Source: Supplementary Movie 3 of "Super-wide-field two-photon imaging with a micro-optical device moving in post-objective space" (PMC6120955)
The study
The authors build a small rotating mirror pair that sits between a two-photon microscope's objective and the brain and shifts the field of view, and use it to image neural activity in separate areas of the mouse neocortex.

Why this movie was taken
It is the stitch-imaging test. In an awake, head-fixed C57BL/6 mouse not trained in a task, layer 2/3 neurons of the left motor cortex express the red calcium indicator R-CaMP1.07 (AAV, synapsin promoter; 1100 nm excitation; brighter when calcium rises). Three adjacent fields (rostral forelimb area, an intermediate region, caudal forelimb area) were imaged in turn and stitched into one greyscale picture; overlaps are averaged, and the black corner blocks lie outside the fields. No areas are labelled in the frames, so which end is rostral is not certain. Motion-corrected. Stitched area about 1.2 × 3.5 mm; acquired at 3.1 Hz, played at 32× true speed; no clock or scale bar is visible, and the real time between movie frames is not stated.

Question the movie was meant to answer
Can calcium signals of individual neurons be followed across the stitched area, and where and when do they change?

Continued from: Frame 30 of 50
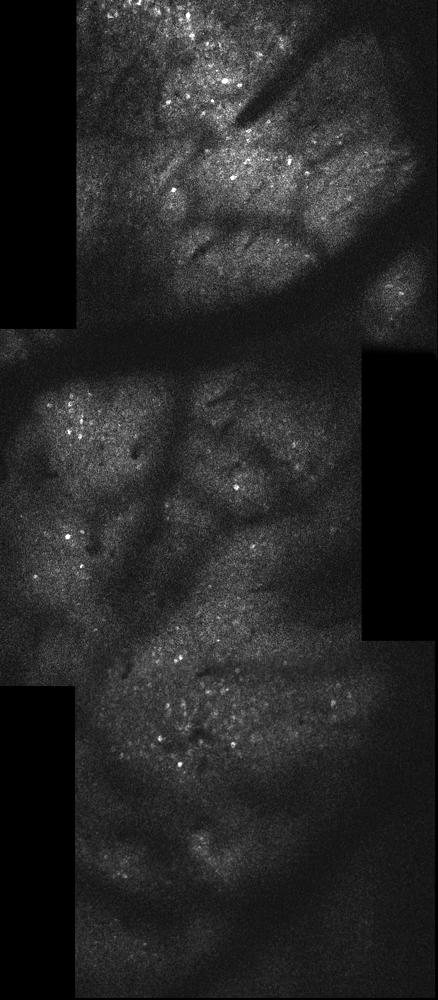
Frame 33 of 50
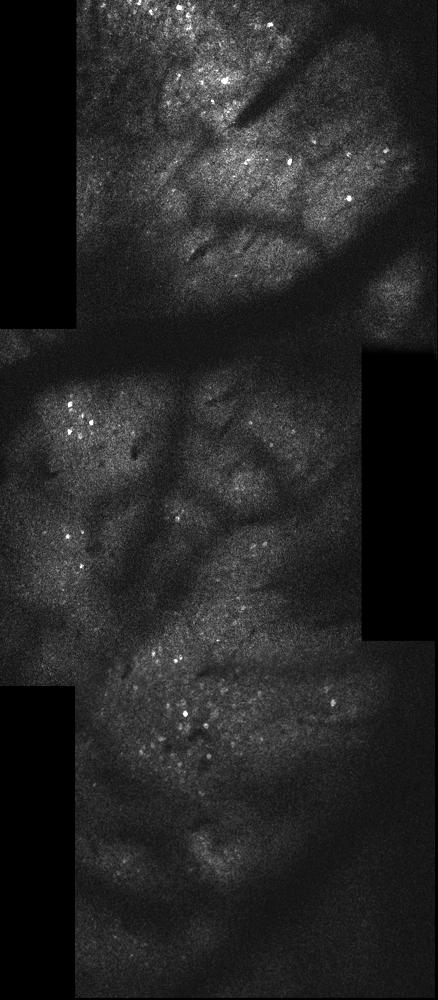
Layer 2/3 neurons in the adjoining patch of the brightly labelled end field, quiet at frame 30, fire again. Scattered cells near its outer edge brighten at 32 and 33, and the sustained soma that had faded by 30 begins to rise at 32 and is again the brightest there at 33, probably reporting a fresh spike burst in the same cell. In the central patch, one soma keeps its calcium high throughout while its former partner fades by 32. The second opposite-flank soma decays stepwise, as clearance predicts. A far-edge cell near the large vessel rises at 31 and holds. Close neighbours change in opposite directions, which points to separate firing rather than movement.

In the middle field, the neuron across the vessel loses most of its signal by 33, while another beside a vessel branch rises from 31 and peaks at 32. The upper cluster resolves into three bright somata by 33, perhaps through shared input.

In the opposite end field, an outlying neuron brightens at 31–32 and then dims. The pair near the overlap weakens and recovers at 33, when one cluster cell jumps to dominance; it is the soma that also led this field around frames 9 to 15, so the same neuron is reused.

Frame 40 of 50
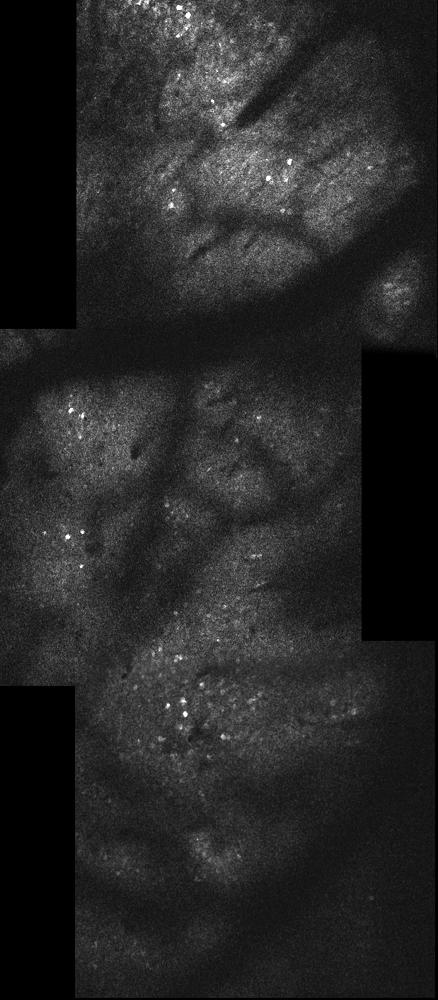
Layer 2/3 neurons in the brightly labelled end field show repeat firing here: several clear their calcium and are recruited again. In the central patch, a soma beside the persistently bright one rises from frame 35, peaks at 36, fades by 39 and returns at 40, probably a second burst. A lower neighbour is brightest at 38–39. On the opposite flank, one cell lights at 34 and dims, another is prominent at 39, and both are bright at 40. Such overlap could reflect shared input or coincidence. The adjoining patch's leading cell decays stepwise after 33 and is nearly gone by 37, as clearance predicts, while a cell above it re-brightens at 38 and fades by 40.

In the middle field, the upper cluster stays strong to 35, wanes by 39, and partly recovers as a close pair at 40. The long-active soma persists, joined at 38–39 by cells beside it; one below it flashes at 36–37.

In the opposite end field, the dominant soma holds as two near neighbours strengthen at 40. The outlying neuron fades; the pair near the overlap dims by 36, fires again at 37–38 and weakens by 40. Activity therefore stays sparse, with cells reused.

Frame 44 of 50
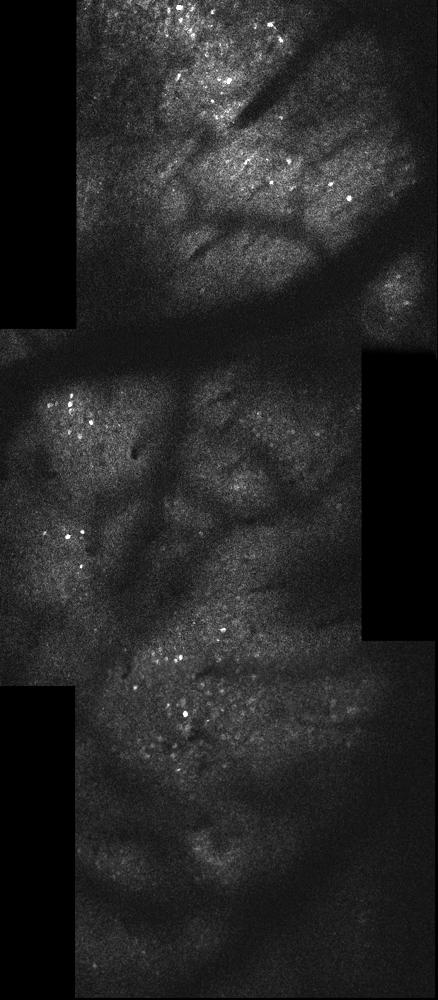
Layer 2/3 activity in the brightly labelled end field moves back into the adjoining patch as nearby cells fall quiet. The soma there that was sustained earlier jumps from the haze again at frame 42 and stays high, and a second appears close by at 44. The pair on the opposite flank meanwhile dims stepwise to background, as clearance predicts.

In the central patch, two touching somata are both bright at 41, but only the lower one remains clear by 43, so separate cells fired rather than one shifting. A pair at the patch's edge peaks at 41 and is nearly gone by 43. The thin oblique streak in this patch, seen on and off since the first frames, is bright again, perhaps a calcium-filled dendrite. Cells near the large vessel and far edge intensify by 44.

In the middle field, the upper cluster's close pair expands into a loose column, perhaps through shared input, while the long-active soma and its companions persist. Across the vessel, one neuron brightens at 42 and then fades.

In the opposite end field, the dominant soma falls by about half at 42 and recovers at 43, probably a lull followed by renewed firing, and outlasts its two near neighbours. A cell near the overlap rises at 44.

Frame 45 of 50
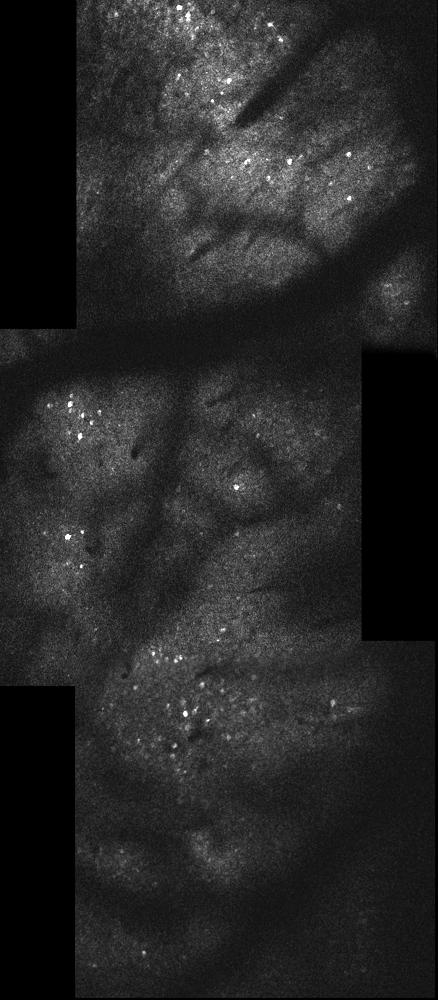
Scattered layer 2/3 neurons join around a few cells that keep their calcium high; recruitment is widest in the opposite end field, while the neuropil does not brighten in any field, so this is unlike the shared rise around frame 25. In the adjoining patch of the brightly labelled end field, a soma rises from the haze to match the sustained one, and a weaker cell appears beyond it. The neuron that joined at frame 44 already dims, so its spiking was probably brief. In the central patch, one neuron strengthens near that border, while a bright soma gives way to another almost touching it; the surrounding cells hold their positions, which points to separate firing.

In the middle field, the neuron across the vessel that was active at frames 28 to 31 jumps to high brightness again, probably with a fresh burst. The upper cluster shifts its brightest signal to a lower cell, and the long-active soma persists.

In the opposite end field, many cluster cells rise moderately around the dominant soma, as do an outlying neuron and a remote one, while the cell near the overlap fades. Shared input could recruit that cluster, though the number of cells rising in this step is within what chance overlap would give.

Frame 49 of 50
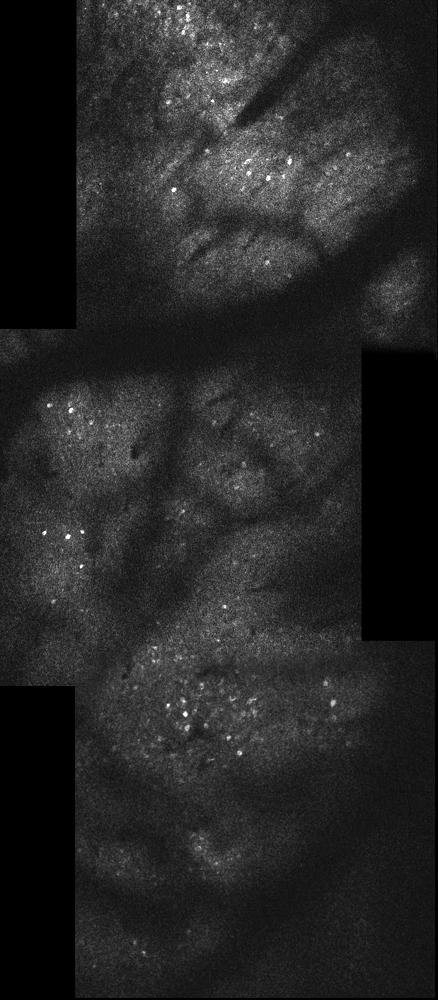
Layer 2/3 activity leaves the adjoining patch of the brightly labelled end field as neurons on other sides of the central patch take over. In the adjoining patch, several cells are bright at frame 47, but almost all are dim by 49, including the sustained one, as expected of active rather than fixed signals. An opposite-flank neuron rises from 46 to 48 and holds, while a central-patch soma joins its bright neighbour at 48. Beyond the vessel branch, scattered cells appear at 48, one clearly outlasting the rest. Such staggered onsets suggest separate inputs more than one shared burst.

In the middle field, the neuron across the vessel that jumped at 45 loses over half of its signal by 47 and is faint by 49, another short event with clearance. The upper column shrinks to two clear somata, while the long-active soma gains a bright neighbour from 47.

In the opposite end field, a row near the overlap flares at 46–47 and then fades. The dominant soma weakens around 47–48 and recovers, perhaps through renewed firing, as the outlying neuron strengthens.

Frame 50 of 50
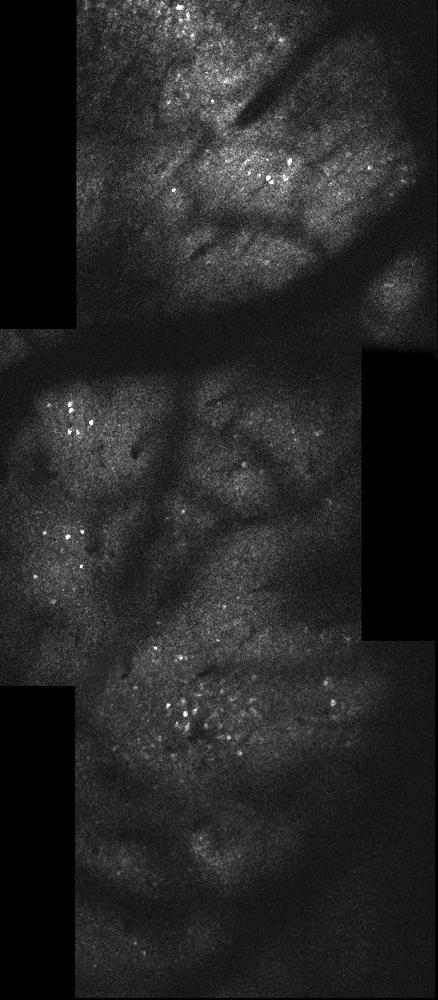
Several layer 2/3 neurons in the middle field's upper cluster brighten in one step: two dim somata rise sharply and others rise from lower levels, one touching a cell that was already bright. A fifth cell beside them fades, and the long-active soma and its companions hold steady, so a field-wide focus change is unlikely. This group has filled and thinned several times, but over the whole movie its cells rise and fall together no more than chance overlap predicts. Its busy moments are therefore not evidence of shared input.

A neuron farther along also lights up, while one across the vessel dims.

In the brightly labelled end field, the opposite-flank neuron and the lone cell beyond the vessel branch lose signal. A central-patch soma gains a touching bright partner, and a far-edge cell intensifies. In the opposite end field, two cells near the overlap rise as the dominant soma persists and the outlying neuron weakens slightly.

Overall, single-cell calcium changes can be followed across all three fields: somatic activity is sparse, turns over cell by cell and reuses cells, with one clear shared rise of the neuropil around frames 24 to 26. Its behavioural cause and the order of the areas remain untested.

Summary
Layer 2/3 motor cortex neurons exchange excitation with their neighbours and are restrained by interneurons. When a cell spikes, calcium enters and brightens R-CaMP1.07, and the signal fades as pumps clear it. Throughout the movie a sparse, changing set of somata was bright while most stayed near baseline. Isolated events rose within one frame and fell to about a third of their peak two frames later; longer signals therefore mean repeated firing. Twice the neuropil brightened in all three fields together: by about a tenth at frame 15, fading over the next two frames, and by 10–20% at 24–26, peaking at 25 and largely gone by 27. More somata than chance predicts rose at 25; at 16 the far-edge group of the brightly labelled end field was most active. One soma in the adjoining patch fired in long episodes (1–5, 11–18, 20–28, 33–35, 42–46). In the middle field, two neighbouring neurons across the vessel fired in turn, one at 26–27, the other at 28–31 and again at 45–46. In the opposite end field, one soma led around 9–15 and from 33 onward, dipping at 42 and 47–48. No slow wave crossed the cortex.

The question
Largely yes. Calcium signals of individual neurons can be followed in all three fields: somata keep their positions while close neighbours change in opposite directions (17, 20, 26, 45), and cells fade and return (10–14, 18–20, 35–40). Turnover was staggered; neighbouring somata were no more alike in timing than distant ones, apart from the shared neuropil rises. Several things stay open. The fields were imaged in turn, so the neuropil rises coincide to within a frame but which area led is unknown. Frame spacing is not stated; at 3.1 Hz it cannot be below 0.32 s, and decay over one to two frames, with a sensor decay of about 0.3 s after one spike in vivo (PMC5480891), suggests it is not much longer. The brightest somata reach the display limit, which can hide changes at their peaks. Vessels hide some cortex, and the dim outer parts of the opposite end field yield few trackable cells.

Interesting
1. At frames 15 and 24–26 the neuropil rose in all three fields while vessels barely changed and fine structure stayed equally sharp. Arousal or movement could drive this: neuromodulatory axons carry behavioural-state signals across the dorsal cortex (PMC10238096). Confidence is high for the rise, low for the cause. Test with limb and pupil video, a calcium-insensitive reference fluorophore, and simultaneous imaging of two areas.

2. The middle field's upper cluster looks like an ensemble that re-forms (1, 33, 50), but its cells rose and fell together no more than time-shifted copies of themselves. Independent, frequently firing cells that sit close together are enough to explain it. Confidence is moderate, because 50 frames would miss weak coupling. Test correlations in longer recordings, then stimulate one member optically.

3. Among the longest-lasting bright middle-field somata, one dropped to half or less at 5–8 and 24–25, so it is active, perhaps tonically firing or an interneuron. Another nearby barely changed through all 50 frames; it may express the sensor strongly, be unhealthy or fire tonically. Confidence is high for the contrast, low for cause. Test with interneuron labelling and cell-attached recording during imaging.

